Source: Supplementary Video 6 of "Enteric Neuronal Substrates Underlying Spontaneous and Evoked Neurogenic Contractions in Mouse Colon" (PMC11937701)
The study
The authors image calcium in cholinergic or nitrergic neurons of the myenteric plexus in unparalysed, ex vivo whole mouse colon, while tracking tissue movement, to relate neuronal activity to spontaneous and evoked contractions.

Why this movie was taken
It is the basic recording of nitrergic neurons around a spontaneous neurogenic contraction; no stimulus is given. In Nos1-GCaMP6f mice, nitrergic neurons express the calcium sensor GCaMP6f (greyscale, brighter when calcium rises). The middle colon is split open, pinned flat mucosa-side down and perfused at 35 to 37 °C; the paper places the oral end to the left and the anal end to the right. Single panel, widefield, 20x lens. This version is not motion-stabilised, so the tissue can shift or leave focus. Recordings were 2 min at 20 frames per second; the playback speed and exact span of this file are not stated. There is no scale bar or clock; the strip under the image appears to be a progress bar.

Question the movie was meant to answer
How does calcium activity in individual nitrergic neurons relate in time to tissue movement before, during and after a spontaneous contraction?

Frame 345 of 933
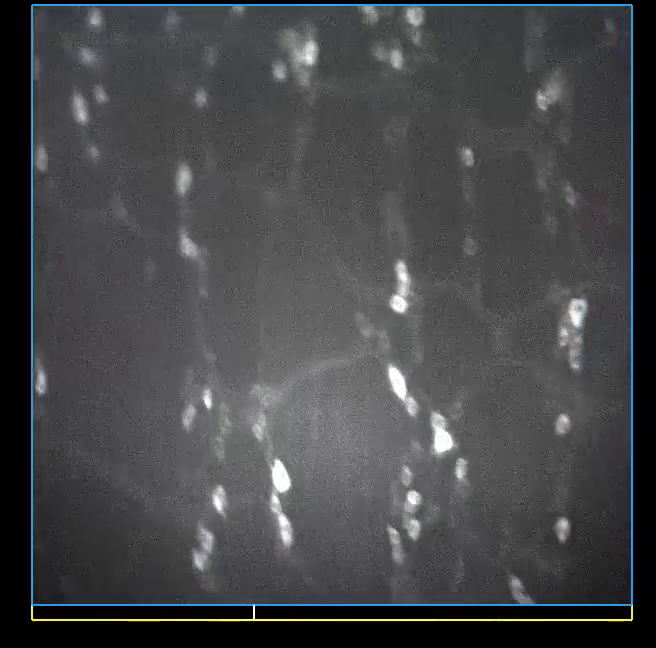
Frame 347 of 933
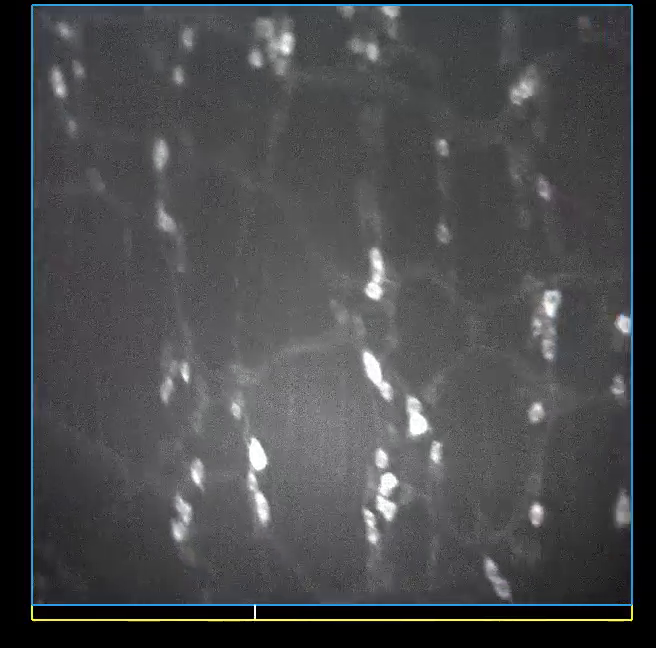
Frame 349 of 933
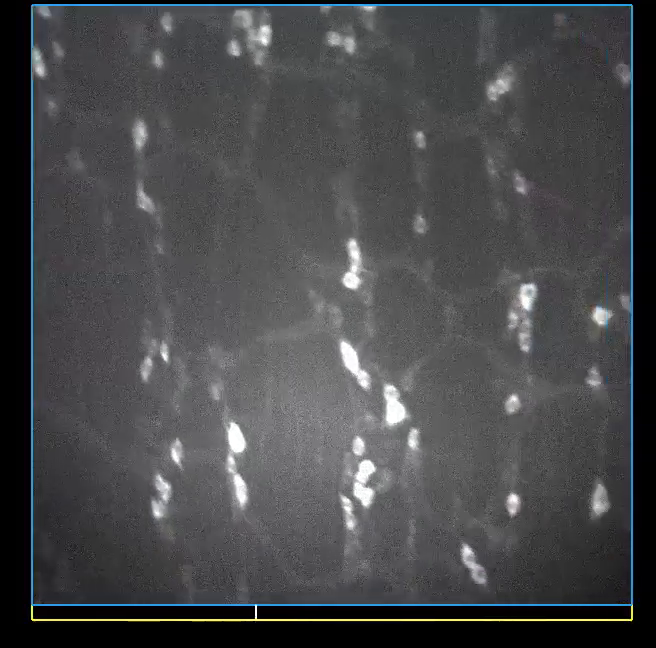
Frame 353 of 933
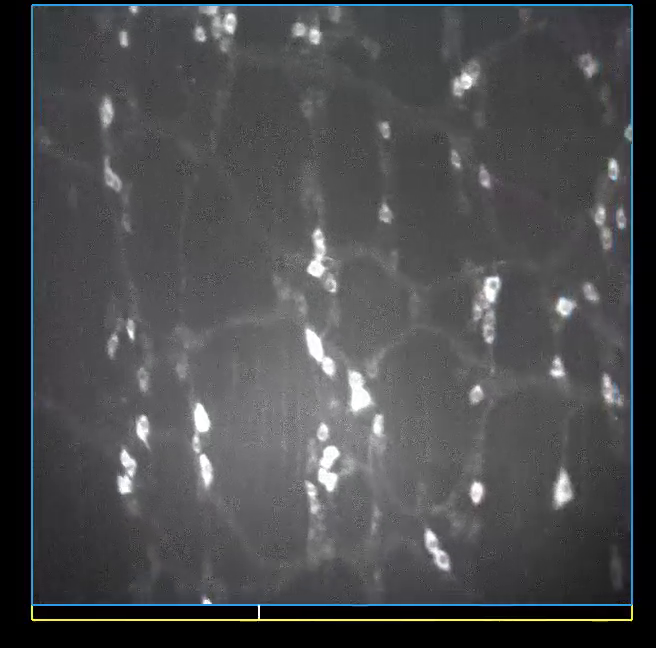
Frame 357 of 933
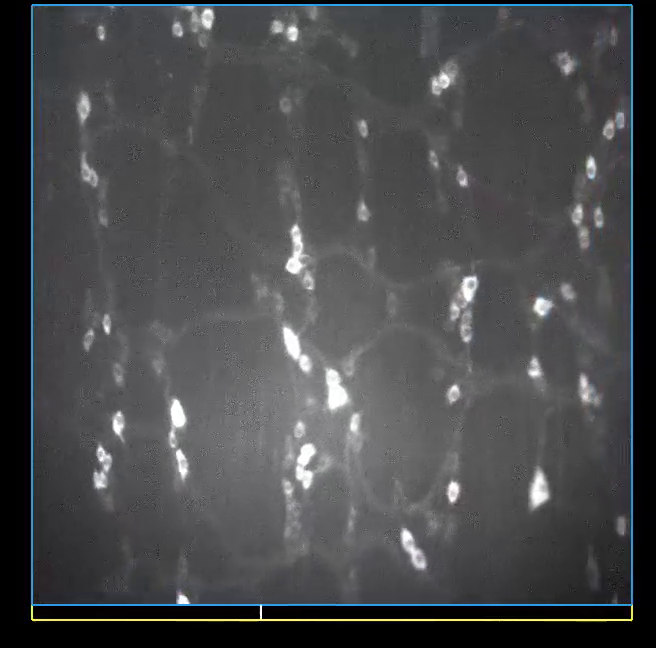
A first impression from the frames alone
Tonically active nitrergic neurons fall silent beside strongly recruited neighbours. Seen: cells that burst up to about 267 are faint bodies at 345-409, in frames where neighbours a cell diameter away are filled with signal and strands are sharp. Blur therefore does not explain the dimness. Established: a similar split was reported in nNOS-GCaMP3 mice [PMC4639702]. Inference: the silenced cells could be inhibitory motor neurons whose pause lifts tonic inhibition. The side-by-side contrast suggests an active pause or loss of cell-specific drive, not a general loss of excitability.

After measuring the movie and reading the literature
Many nitrergic neurons fall silent during contraction
As the mouse colon contracts, many of the nitric-oxide neurons that had been flickering go almost quiet while some neurons right beside them light up strongly, which is a main result the paper itself reports and plots.

Two things cannot be tested from these files: what the quiet cells are, and why they stop. There is no calcium-insensitive colour, no stain of this field and no electrical recording. What follows is about activity only.

Between contractions the nitrergic neurons of the mouse colon flicker, and this is thought to help hold the muscle relaxed. The first reader saw many go dim during a spontaneous contraction beside very bright neighbours, and suggested pausing inhibitory motor neurons.

The observation is real. In the stabilised copy of this recording, ten hand-picked cells made 94 calcium transients in frames 1-300 and three in frames 345-460, when about 36 were expected. Hand picking is biased, so I seeded automatically: 22 active, non-recruited seeds, some sharing a cell, went from 183 events to 16, when about 71 were expected. Four neighbours rose two- to four-fold in the same frames. Blur is a weak rival: several cells stop in sharp frames, nerve strands are sharp again at 345-409, and transients added back were found in 36 of 40 cases, or 30 of 40 after a five-pixel blur. Some cells fire again later, which argues against bleaching.

Some results narrow the claim. The quiet is not absolute: three of ten cells fire once. Two of six cells I first called recruited did not clearly rise. Recruited cells mostly flicker beforehand too. In the two evoked-contraction movies the match is partial: one row in each loses flicker, and the second row hardly does or does not.

The interpretation is partly supported. A selective stop is seen; motor neuron identity is a reasonable inference; active inhibition against lost excitatory drive is untested.

None of this is new. The source abstract states that a large nitrergic population shuts off just before contraction and another turns on just after. Figure 8B plots this field, with cells 1-5 off and 6-9 on, and a stray event in one off cell like the one I found. The paper counts 52.6% off and 39.6% on and assigns the off cells to inhibitory motor neurons. GABA marks some off cells and no long-on cells. Figure 9 shows that silencing nitrergic neurons impairs propagation, but does not identify the off cells. Hennig and colleagues described two silenced and two activated nitrergic cells in 2015, with the same reading.

A possible staggered order of stopping remains, but it rests on ten cells in one contraction and changes with where the trace is placed, so it deserves little weight.

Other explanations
1) Defocus as the full explanation (about 0.05): for, blur around frame 320 and soft upper-strand cells. Against, several cells stop at about 200-230 in sharp frames, strands are sharp at 345-409, and 30 of 40 added transients survive a 5-pixel blur. Very strong blur (8 pixels) would hide half. The fall in baseline is less secure than the loss of transients. 2) Display scaling or glare (about 0.01): background-normalised traces lose transients. 3) Bleaching or run-down (about 0.01): against, l5, m3 and the two elongated cells fire again. 4) Chance pauses: possible for l2 and u3 (2-3 events before), unlikely for u2, l1, m1, l5 (13-17 before, 0 during). 5) Active inhibition against loss of drive: undecided.

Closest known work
PMC11937701 (source, opened in passages): same movie, cells, split, counts and motor neuron reading. PMC4639702 (Hennig 2015, opened in passages; figure not viewed): Figure 6B caption, nNOS-GCaMP3 colon, two silent cells activated and two active cells silenced at CMMC onset, with the interneuron and inhibitory motor neuron reading; differs in indicator and cell number. PMC6416298 and PMC3796268: seen in search only, not opened. Left as new: nothing in the main claim.

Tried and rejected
First trace script failed, rerun. Hand picking was circular, so automatic seeding was added; it gave a weaker but clear drop. Detection power tested by adding transients back. Rigid tracking of mmc8 and mmc9 holds only locally, so no per-cell counts there. Ratiometric reference, marker staining and patch recording cannot be done from these files; class stability across contractions of the same cells was not measured. Cholinergic movies not opened.

